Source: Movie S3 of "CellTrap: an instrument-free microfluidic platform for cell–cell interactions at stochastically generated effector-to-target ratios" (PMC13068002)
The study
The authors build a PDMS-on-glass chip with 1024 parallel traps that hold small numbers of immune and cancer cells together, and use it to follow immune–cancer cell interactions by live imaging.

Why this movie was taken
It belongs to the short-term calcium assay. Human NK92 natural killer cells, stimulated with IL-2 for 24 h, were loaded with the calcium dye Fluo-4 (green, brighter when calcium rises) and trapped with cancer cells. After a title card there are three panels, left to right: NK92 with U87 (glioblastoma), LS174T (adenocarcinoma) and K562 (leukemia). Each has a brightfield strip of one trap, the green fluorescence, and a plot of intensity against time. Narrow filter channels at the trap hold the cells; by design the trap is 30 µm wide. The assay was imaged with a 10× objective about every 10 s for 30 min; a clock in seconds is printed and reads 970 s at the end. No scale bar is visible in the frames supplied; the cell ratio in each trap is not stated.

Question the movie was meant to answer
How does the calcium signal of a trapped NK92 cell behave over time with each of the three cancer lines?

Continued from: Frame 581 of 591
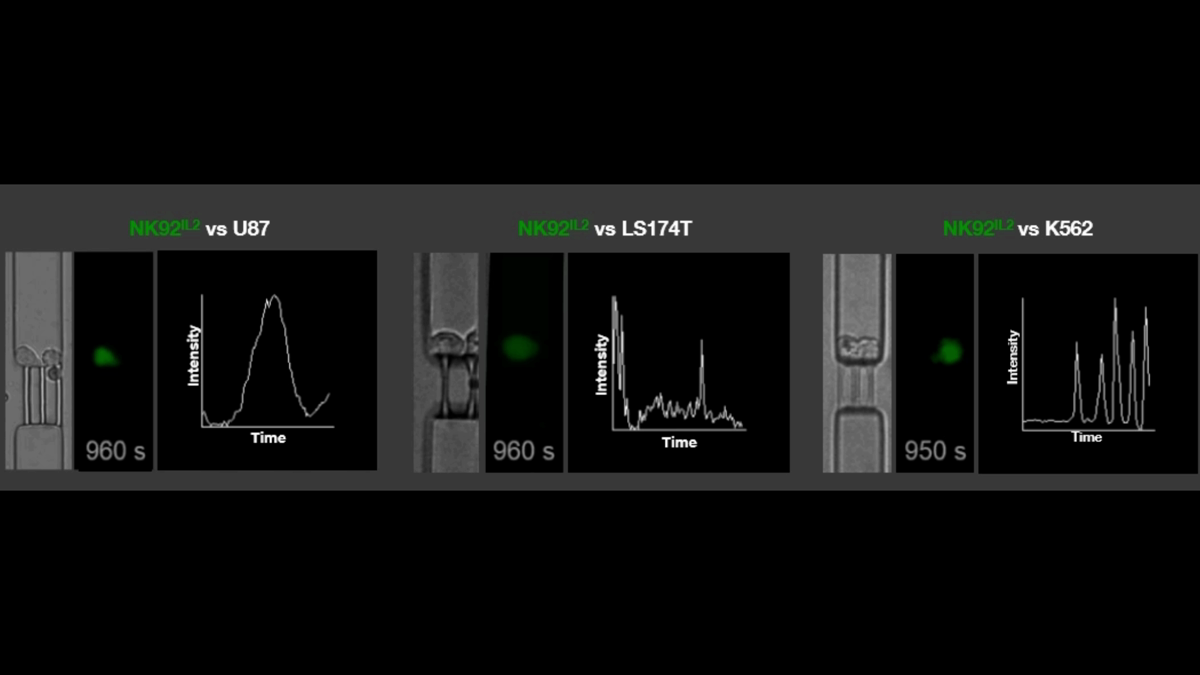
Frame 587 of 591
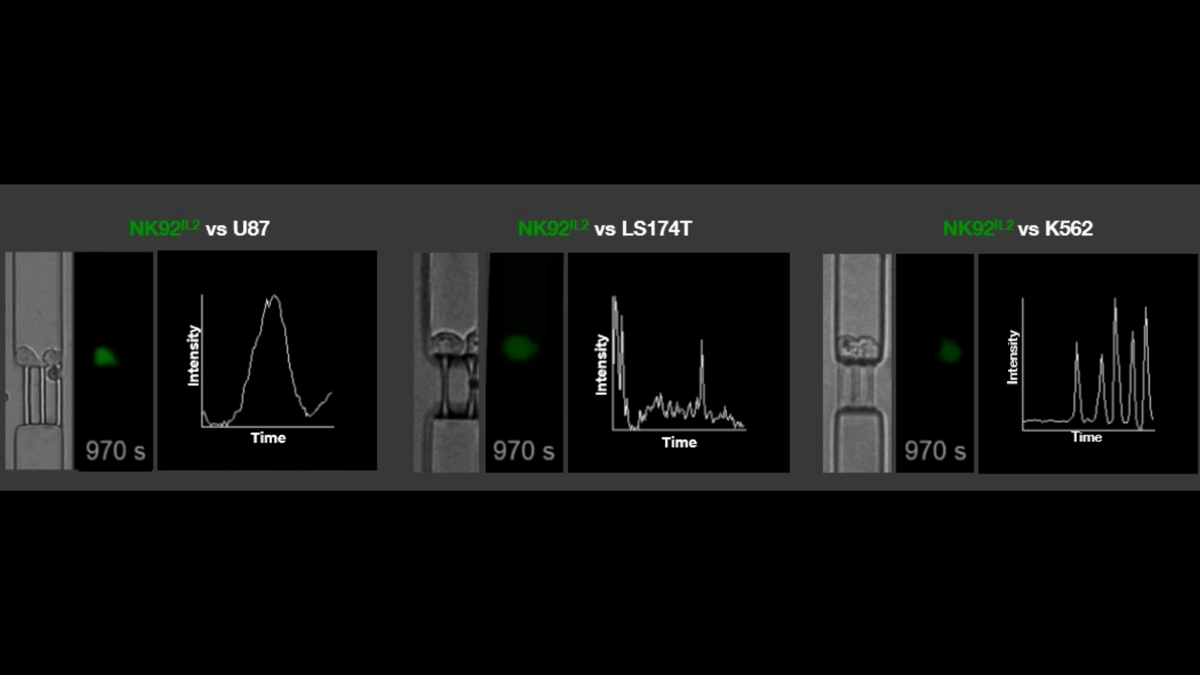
The K562-facing NK92 cell is finishing its fifth calcium spike. Its Fluo-4 excess falls from about a third of the peak at 950 s to roughly a tenth at 960 s and near baseline at 970 s. This slowing decline fits SERCA and plasma-membrane pumps, which clear less as calcium drops, with little Orai1 influx opposing them. The trace is still falling when the movie ends, so it cannot show whether this spike, like the fourth, would be followed by a dip. Its process fades again with the spike.

The U87-facing cell holds its partial second rise, and the LS174T-facing cell stays near its floor; neither changes clearly in this last step.

All three pairs remain together, and the rounded, knobbly U87 target still has a continuous outline. The clock stops at 970 s, well short of the 30 min assay, so whether the K562-facing cell would fire again, or the U87 target would recover or lyse, remains open.

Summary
IL-2-stimulated NK92 cells read a neighbouring tumour cell through surface receptors. In other work, NK receptor signalling makes IP3, the ER releases calcium, and STIM opens CRAC (Orai1) channels that admit more (PMC9088006); pumps clear it. Here each Fluo-4-loaded NK92 cell already touched its apparent single partner at 0 s, and calcium then followed three courses. The LS174T-facing cell gave a double burst, peaking at about 10 and 60 s, reached its floor by 120 s, fluctuated weakly from about 190 s, and spiked once near 660 s. The U87-facing cell stayed low until about 200 s, leaned against its target while calcium rose to a plateau around 480-560 s, returned near its start by 780-820 s, and rose again after 860 s. The K562-facing cell was quiet until about 370 s, then fired five spikes, near 400, 590, 690, 820 and 920 s, falling to or near baseline after each. One target visibly reacted: from about 530 s the U87 cell turned from a smooth dome into a knobbly, restless, rounding cell. All pairs stayed together and none lysed. ER release, Orai1 influx and pump clearance probably shaped the signals, but none was tested.

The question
The movie answers this clearly for these three cells, but only partly for the three cancer lines. Facing U87, calcium makes one slow wave lasting about ten minutes, then starts to recover (frames 297, 507, 587). Facing LS174T, it bursts early, then stays low apart from one late spike (frames 153, 437, 507). Facing K562, it is silent for about six minutes, then spikes repeatedly (frames 297, 507, 587). With one pair per line, no target-free NK92 cell and separate plot scales, target identity cannot be distinguished from NK92 variability, and amplitudes cannot be compared. Completed killing is not shown.

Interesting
First, the U87 target starts blebbing or ruffling at about 530 s, as its partner's calcium reaches its plateau (frames 341, 369, 507). A lytic hit would fit: in other work NK killing is recognised as blebbing followed by lysis, and granule delivery needs calcium and a sustained contact (PMC5216932). But U87 cells without NK cells also look knobbly in the companion movie, so my confidence is moderate at best. A membrane-integrity dye, a granzyme B reporter in the target and U87-only traps at the same 10 s interval would decide.

Second, the K562-facing cell waits, then fires every 100-190 s. Signals may build to a threshold and then drive IP3-ER cycles. The pattern is clear, the mechanism a guess; Orai1 or PLC inhibitors across many pairs, with a degranulation reporter, would test it. Its process toward the target reaches almost the same point at every peak, so brighter dye rather than extension probably explains its comings and goings.

Third, the LS174T-facing cell's burst falls right after recording begins, when loading forces may still act. It could be mechanical, perhaps through Piezo1, rather than recognition. I have low confidence in either; trapping NK92 cells alone, or with a Piezo1 blocker, and imaging from first contact would separate them.

